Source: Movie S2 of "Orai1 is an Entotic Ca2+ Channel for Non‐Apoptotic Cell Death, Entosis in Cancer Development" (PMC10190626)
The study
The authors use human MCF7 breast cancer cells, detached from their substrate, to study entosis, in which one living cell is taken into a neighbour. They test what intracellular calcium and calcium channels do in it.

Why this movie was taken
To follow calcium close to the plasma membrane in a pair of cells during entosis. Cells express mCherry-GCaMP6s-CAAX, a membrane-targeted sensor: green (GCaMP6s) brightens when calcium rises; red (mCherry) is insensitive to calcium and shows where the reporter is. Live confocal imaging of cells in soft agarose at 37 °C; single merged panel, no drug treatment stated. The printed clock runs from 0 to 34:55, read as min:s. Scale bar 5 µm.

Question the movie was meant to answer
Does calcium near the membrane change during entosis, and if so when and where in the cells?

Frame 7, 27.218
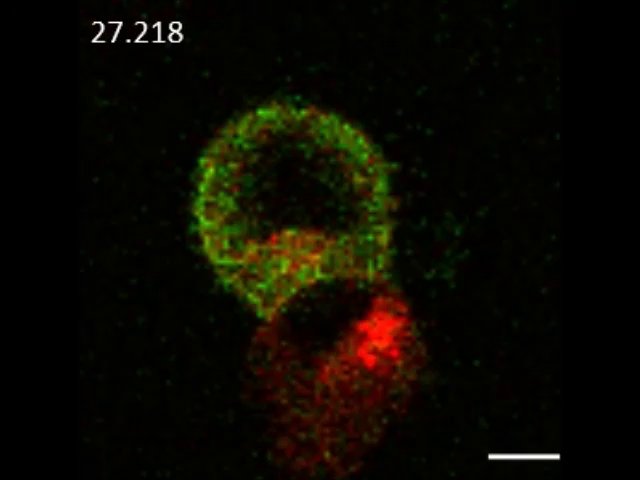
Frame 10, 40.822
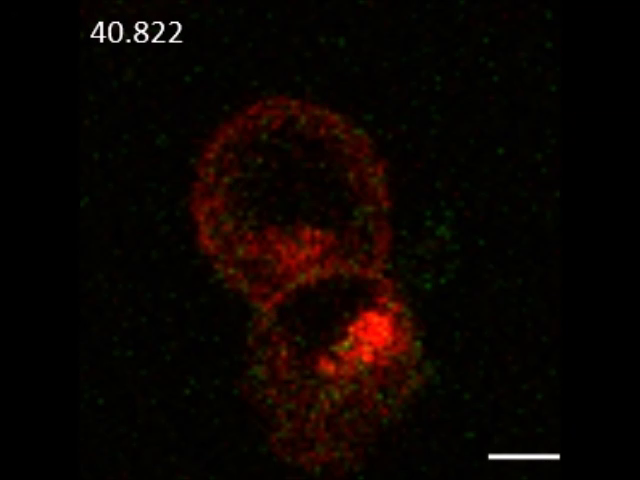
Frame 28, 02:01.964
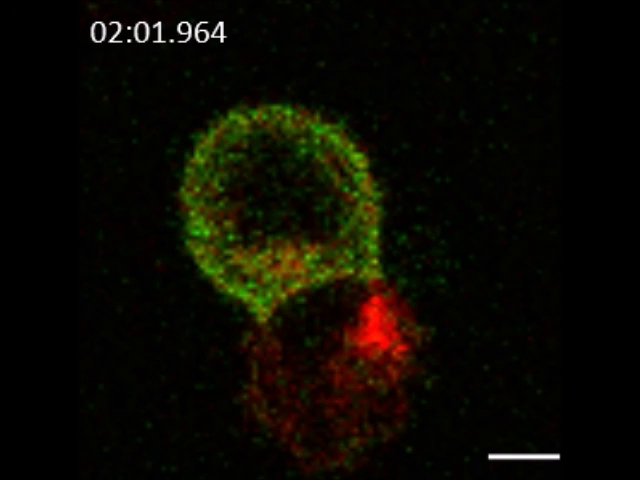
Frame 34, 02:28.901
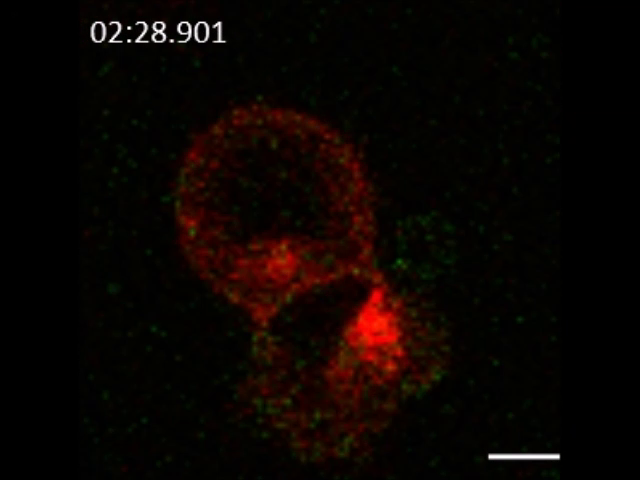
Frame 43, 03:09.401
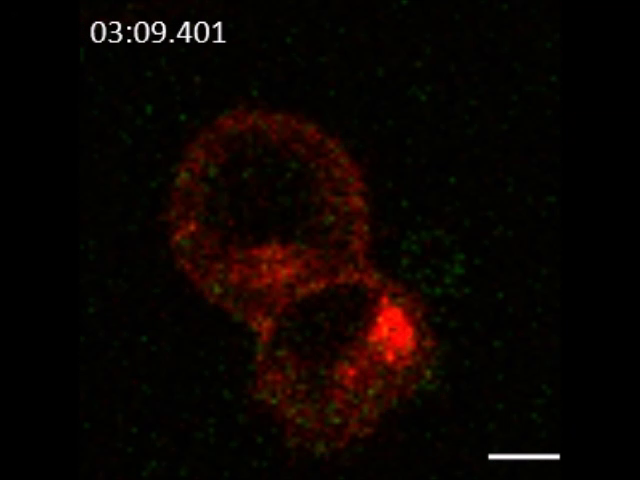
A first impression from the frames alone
The engulfer stops spiking about 3 min before the contact starts to advance: a possible switch from 'spiking and static' to 'silent and advancing'. Seen: eight calcium transients occur 80-150 s apart from 0:27 to 13:04 while the contact makes no net progress. No 14 s sample shows a spike from 13:04 to 20:57, and the contact advances about 2 µm between about 16:00 and 19:10. Even by the longest earlier gap (148 s), the next spike was due by about 15:32, so spiking lapsed before the advance could be measured. The spikes at 20:57 and 22:18 fall while the contact is holding again. Exceptions: the contact also holds in silence from 24:47 to 29:18, and the weak 30:25 spike falls near a second advance of about 1 µm. Inference: frequent engulfer calcium spikes may keep the cortex contractile and resistant, with their loss permitting entry. Alternatively, a third factor such as adhesion growth could suppress spiking and allow entry. The simple expectation that calcium rises drive each engulfment step is not what this pair shows.

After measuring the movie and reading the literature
Host cell's calcium pulses pause before neighbour sinks in
In one pair of cancer cells, the host cell's regular calcium pulses stopped two to three minutes before the neighbour moved about 2 µm deeper, but only one of three inward movements followed such a pause, so the film does not show that the pause lets the neighbour in.

The main limits come first. This is one pair; only one of its three inward movements followed a calcium pause; and no experiment here acts on calcium in the engulfing cell. The order of events is seen. A permissive switch is not supported.

Entosis needs one cell to push into a softer neighbour. The question is whether the host's calcium pulses hold that entry back.

The film contains about 156 distinct images, 13.5 s apart. The engulfer fires eight transients from 0:27 to 13:04, 81-149 s apart, then none until 20:57, with another at 22:18 and a weak one at 30:25. The pause is real at this sampling: 32 samples stay at baseline, the green-to-red ratio is unchanged and later spikes show the sensor works.

The contact lies 13-14 µm from the engulfer's far pole for the first 15 min and reaches 11.1 µm by 19 min. A fit puts onset at 15.0-16.0 min, two to three minutes after the last spike but at most about a minute after the next was due. The pair shortens too. Rotation may contribute: the invader's bright perinuclear spot fades during the step.

The other movements disagree. Advances at about 4-6 and 30-33 min began within a minute of a spike. One silent spell of eight minutes brought only 0.13 µm. In favour, two of three silent spells did advance and the whole spiking phase gave no net gain. Rotating the spike times against the movement gives p values of 0.26-0.70 at six cut-offs, with little power. In Movie 1 the pair shortens at similar rates whether or not the engulfer is sometimes bright, though sampled only every 5 min. The other films opened cannot test a lag.

The paper already reports the broader pattern. Oscillations occur mainly in early to mid engulfment; Figure 2E shows bursts, pauses and silence before completion, and the wild-type example in Figure 3F stops spiking about 20 min before it. Knockout of Orai1 lowers both spiking and entosis, which does not favour calcium as a brake, although it is not engulfer-specific. I found no plot of contact depth against spikes. Softer hosts are known to favour entry.

My reading is that spiking wanes as engulfment proceeds and this order is one instance of that trend, its timing coincidental or due to a shared cause. What is new is the measured order in one pair. Plotting depth against spikes in the authors' 3 s recordings would test for a consistent lag; engulfer-only perturbation would test cause.

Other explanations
1) Permissive switch: loss of engulfer spikes softens its cortex and permits entry (about 7%). For: silence precedes the largest step; 2 of 3 silent spells advance; soft hosts favour entry. Against: 2 of 3 advances begin within 1 min of a spike; an 8-min silent spell with 0.13 µm net advance; no rotation-test support; Movie 1 rates. In the paper, Orai1 knockout cells spike less and form fewer, not more, entotic structures, though that does not act on the engulfer alone. Required tests that could not be run: many pairs, engulfer-only calcium block or stimulation, and a tension or myosin reporter.
2) Entry, adhesion or membrane stretch suppresses spiking (about 8%). For: onset is only 0-1 min after the missed beat, with a slow 0.3 µm drift at 13-15 min. Against: lapse precedes the measured step; spikes return at 20:57.
3) The step is mainly rotation or focus change (about 15%; some contribution likely). For: perinuclear spot fades, engulfer red dips, pair axis swings from 54 to 64-69 degrees at 19-21 min. Against: depth and shorter length persist and engulfment continues to 34 min. Needs 3D data, not available.
4) Missed spikes at 13.5 s sampling: a few percent for spikes of the earlier size; briefer or smaller signals not excluded. Needs the 3 s raw data.
5) Bleaching or sensor loss: rejected.

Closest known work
PMC10190626 (opened, source) is nearest. Same: bursts, pauses and loss of engulfer oscillation before engulfment completes. Different: traces are aligned to completion, not contact depth, and calcium is argued to promote engulfment. Left as new: the measured order of spikes and contact movement in one pair. PMC9102690 (passages opened, review): stiffer cells invade softer ones; passages read report no engulfer calcium timing. PMC12524069 (passages opened): outer-cell deformability and myosin influence engulfing; no calcium imaging in the passages read. PMC10787830, PMC10907354, PMC11059358: abstract openings only. Five searches found no other study timing calcium spikes against entotic advance.

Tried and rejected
Bleaching, display change and splicing as causes of the silence. Missed spikes by aliasing, judged improbable. Circular rotation tests at six cut-offs: p 0.26-0.70; post-spike advance fraction 0.27; low power. Cup depth from mask notches was too noisy. Whole-invader green peaked at 6:59 with an engulfer spike, probably engulfer lip inside the mask; invader-core region showed nothing above 4 SD but noise was high (2.3) and no positive control exists, so invader silence is not claimed. The visible pair in Movie 4 gave no transient at the spot sampled. The reader's closing remark that calcium rises do not accompany steps is also too strong: 2 of 3 advances began within 1 min of a spike.

